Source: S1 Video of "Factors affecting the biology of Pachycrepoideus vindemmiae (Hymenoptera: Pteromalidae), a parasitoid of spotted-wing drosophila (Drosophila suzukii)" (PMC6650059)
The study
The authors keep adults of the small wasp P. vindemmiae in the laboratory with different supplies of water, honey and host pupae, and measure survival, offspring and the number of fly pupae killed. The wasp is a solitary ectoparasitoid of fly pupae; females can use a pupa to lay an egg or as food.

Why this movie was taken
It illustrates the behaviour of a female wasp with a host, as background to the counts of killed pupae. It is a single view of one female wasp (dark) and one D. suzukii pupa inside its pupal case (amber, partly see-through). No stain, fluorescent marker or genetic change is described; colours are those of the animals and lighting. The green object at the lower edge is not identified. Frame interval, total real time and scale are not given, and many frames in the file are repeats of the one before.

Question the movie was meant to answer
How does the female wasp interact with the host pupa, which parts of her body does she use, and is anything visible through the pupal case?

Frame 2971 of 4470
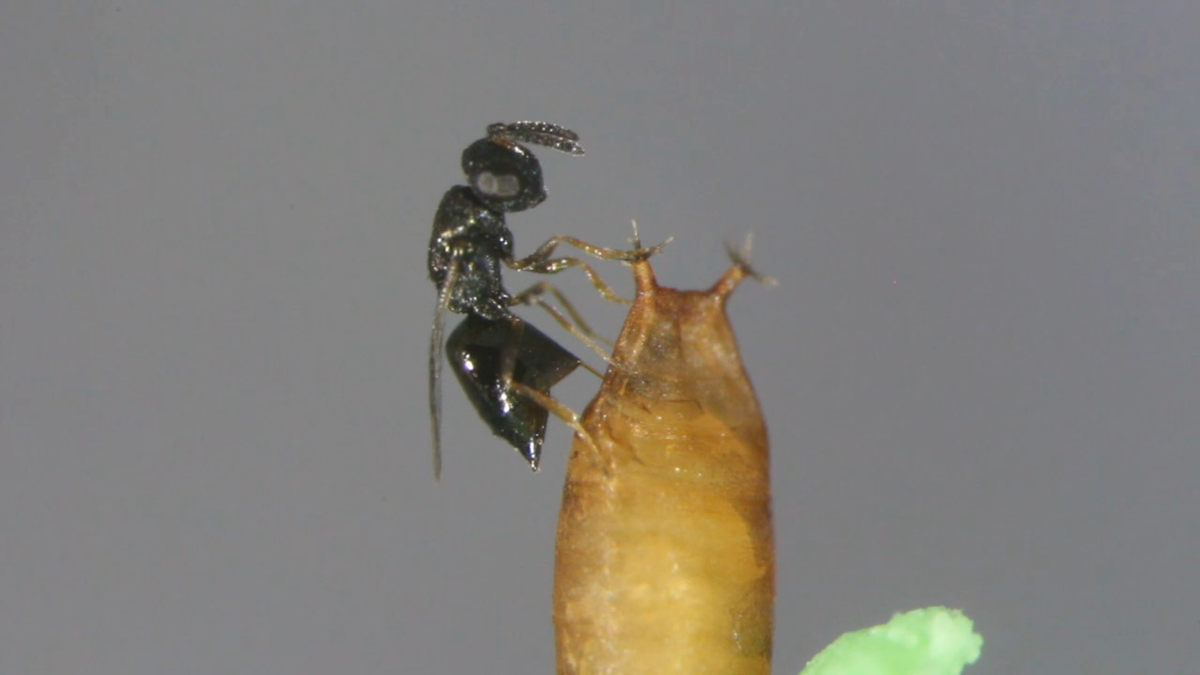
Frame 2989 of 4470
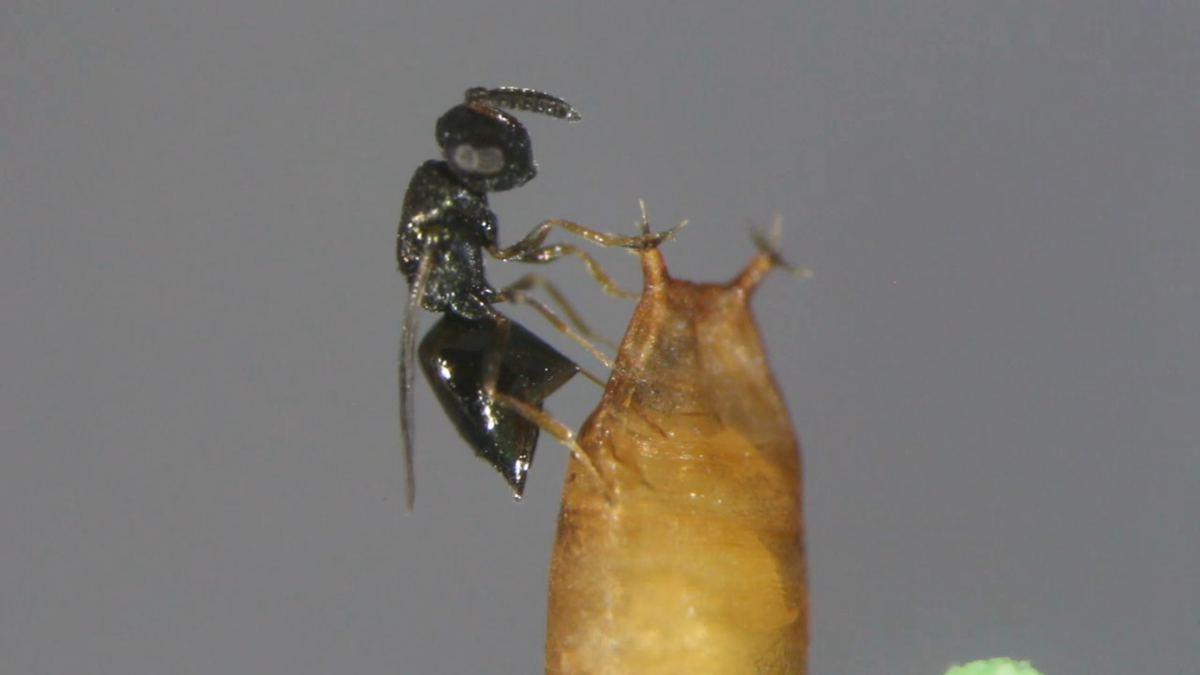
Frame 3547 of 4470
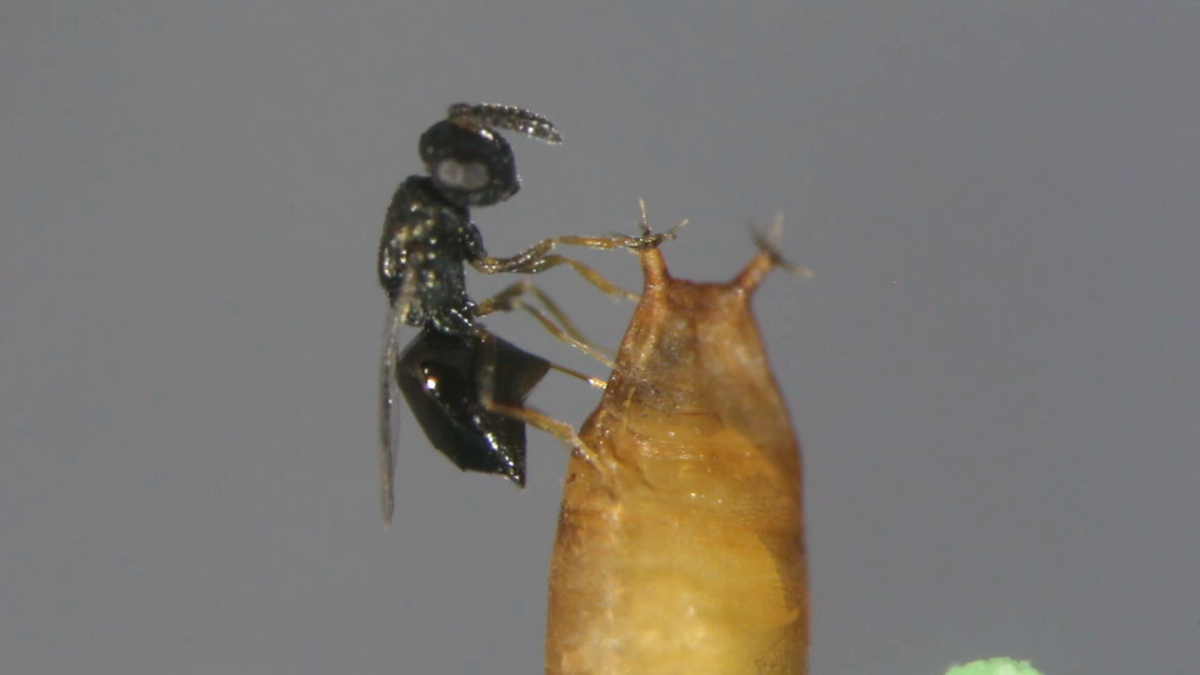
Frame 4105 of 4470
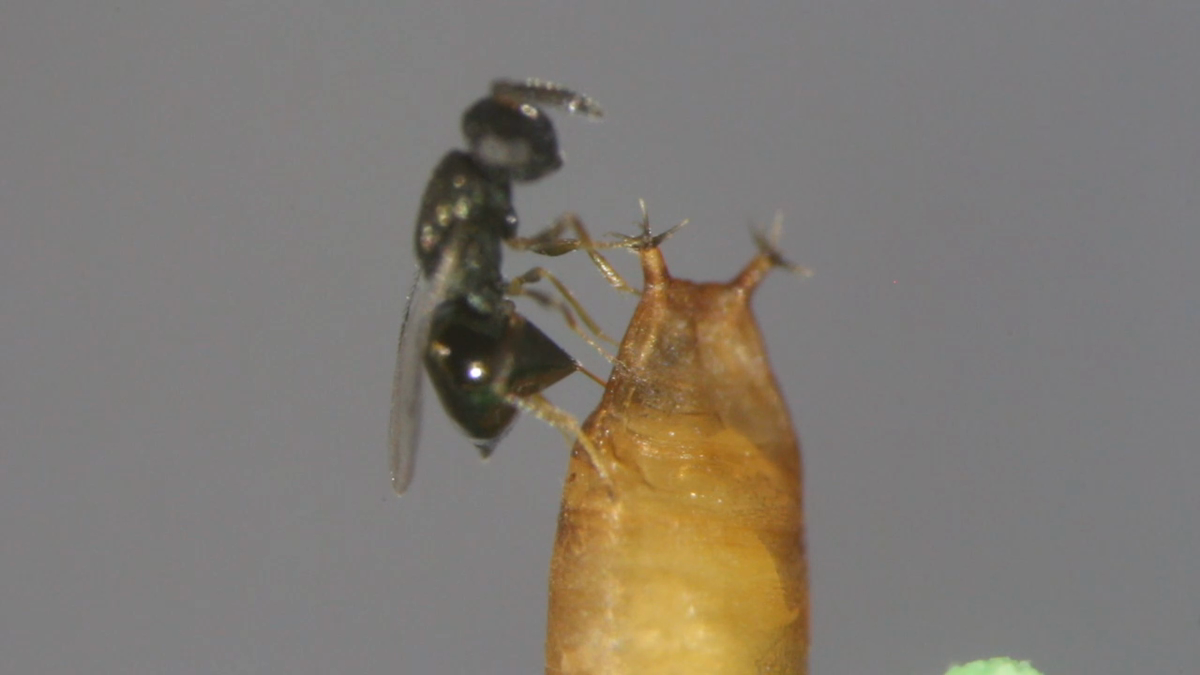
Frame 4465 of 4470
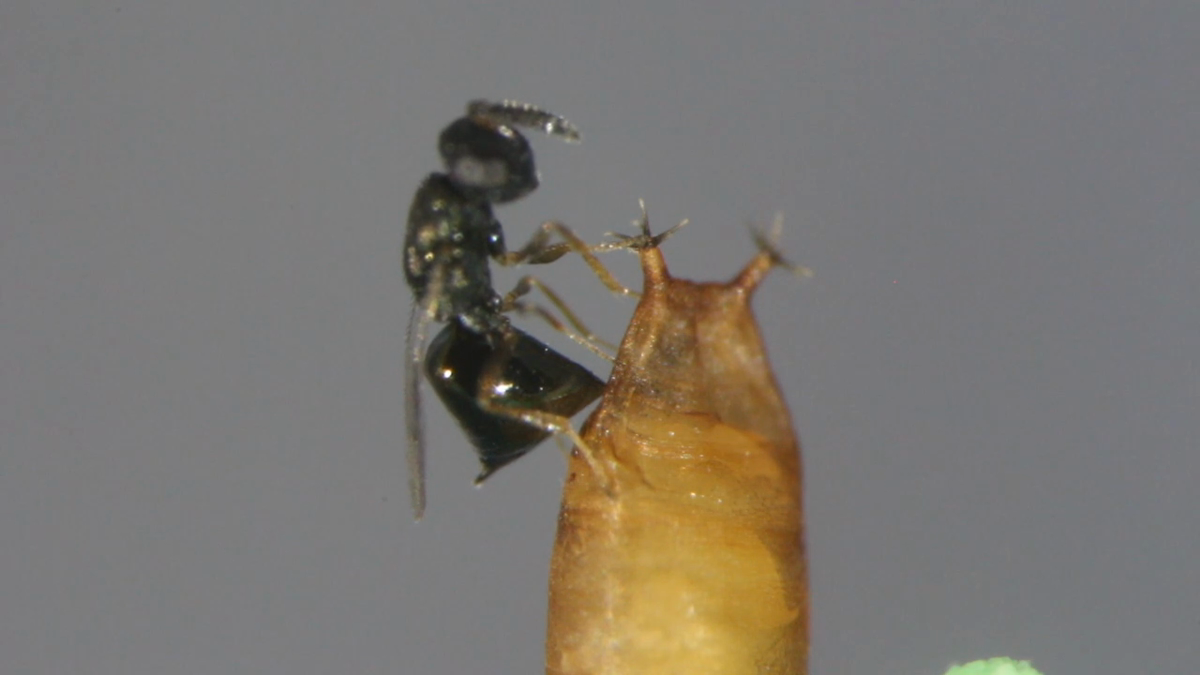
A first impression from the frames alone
The pupa's edge shifts outward when the shaft crosses it and does not return. Seen: from about frame 4260 the yellow pupal margin moves into the head-end space by about 2% of the case width, with a brief bright spot where the shaft meets it. It stays shifted when the shaft is drawn back, and the case itself does not move. It is the only lasting host change in the movie; neither the earlier deep strokes nor the flat thrust at 3657-3713 left a visible change. Inference: the shaft may have deformed the pupa permanently, opened a wound that leaked, or placed fluid that crept along the gap between pupa and case. A fluid front would look like a moving edge without the pupa moving. An elastic push alone would be expected to spring back.

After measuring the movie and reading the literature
Pale rim inside pupal case widens during probing
In one filmed attack, a wasp slid her egg-laying shaft along the front edge of a fly pupa inside its case, and the yellow rim there widened by about 1-3% of the case width and stayed wider after she drew back; a thin film of fluid or a larger area of contact could explain it, but neither is shown.

What cannot be settled comes first. This is one event in one animal, and no frame shows a wound, an egg or a moving drop. The cause of the change is inferred.

The fly pupa lies inside a hard, partly clear case. A yellow rim marks where the pupa meets the paler head-end space. Late in the movie the wasp's shaft enters almost flat and slides along this rim. The first reader saw the rim move outward and stay there.

The change itself is real. Images before and after differ by one clean arc; a control pair of earlier periods shows none. The outer edge moved outward at 9 of 11 points, by 1.4-4.9 px. One unreliable end point read zero, and one in the flat notch profile ran to the opposite search limit. Another profile gave 7.5 px at the notch. The case outline, a fixed crease and the pupal body stayed within 0.2 px. The shift persisted when the shaft was drawn back, until the shaft masked the middle again near frame 4433.

Two details need correcting. The brief bright spot is probably the lit shaft tip. And this is not the only lasting change: a glint away from the shaft brightened around frame 3900 and went out just as the edge began to move.

The first reader proposed a test: does texture behind the edge move with it? Mostly not. Of 26 windows, 21 moved no more than 0.6 px; 5 moved outward by 0.7-1.8 px, mainly near the notch. The inner boundary of the bright band moved inward at 7 of 12 points, by up to 4.1 px, and hardly moved at the other 5. So part of the band widened both ways, which whole-tissue drag would not do. But many windows also stayed still during the earlier deep strokes, so they may lie on the case. The test favours a spreading film or contact patch without deciding it.

I put liquid at about 0.5, dry contact of a bulging pupa at about 0.27 and displaced tissue at about 0.17. Drosophila is known to have fluid in this gap, a related wasp's shaft secretes fluid, and this wasp pierces the host to inject venom. Which of these, if any, acted here is untested.

The source paper notes only that the ovipositor moves between case and pupa. Its Fig 1a shows the unshifted margin. The nearest paper opened, on terebra steering, shows the behaviour in another wasp but, in the passages read, no such lasting change. Interest is modest.

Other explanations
1. Dry contact: pupa bulges and presses on more of the case (about 0.27). For: also widens a contact band without sideways texture motion; glint change suggests surface tilt. Against: less natural for filling a concave notch.
2. Pupal surface or fold dragged and left deformed (about 0.17). For: onset with the shaft; 5 of 26 windows and one line moved outward 0.7-1.8 px. Against: 21 of 26 windows stayed, inner boundary went the other way at 7 of 12 points; but the windows may be case texture.
3. Elastic push only (<0.03). Against: shift remains with the shaft withdrawn.
4. Camera, focus, lighting or splice artefact (<0.03). Against: controls fixed within 0.2 px, none between earlier periods.
Within liquid (0.5): fluid already present about 0.25, host leak about 0.17, wasp fluid about 0.08; judgements, not measurements.

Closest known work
Nearest: PMC10408236 (opened by passages), video of the pteromalid Lariophagus distinguendus steering its terebra around a host in a cavity, with fluid constantly secreted at the tip and along the shaft during drilling, host puncture and egg placement. Same: steered pteromalid shaft beside a concealed host. Differs: beetle host; no lasting change of the host's edge in the passages read. Left as new: one lasting local widening of the pupal margin in a live attack inside a puparium.
PMC8342421 (opened by passages): exuvial fluid fills the space between Drosophila pupa and case; no wasp.
PMC6798170 (opened by passages): P. vindemmiae injects venom into the host haemocoel before laying; no such view in the passages read.
PMC6400901 (opened by passages): same group's filming of P. vindemmiae feeding on D. suzukii; no mention of the shaft in the gap in the passages read.
PMC7349765 (search listing only): venom injected before oviposition.

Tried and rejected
Drift or focus: rejected. Earlier occurrence at other zooms: none convincing, two of five points noisy. Window phase-correlation: unreliable where appearance changed, replaced by profile shifts. My first reading rested on 3 inner-boundary points and a few texture points; the denser test with a synthetic 3 px control shows two-way widening is local (7 of 12) and texture is not wholly still (21 of 26), so I lowered liquid from 0.65 to 0.5. Whether the texture belongs to pupa or case: tested on the deep strokes, unresolved. Left end of the arc could not be tracked. S2: not comparable. Only every eighth frame available, real time and scale unknown, so no speed.

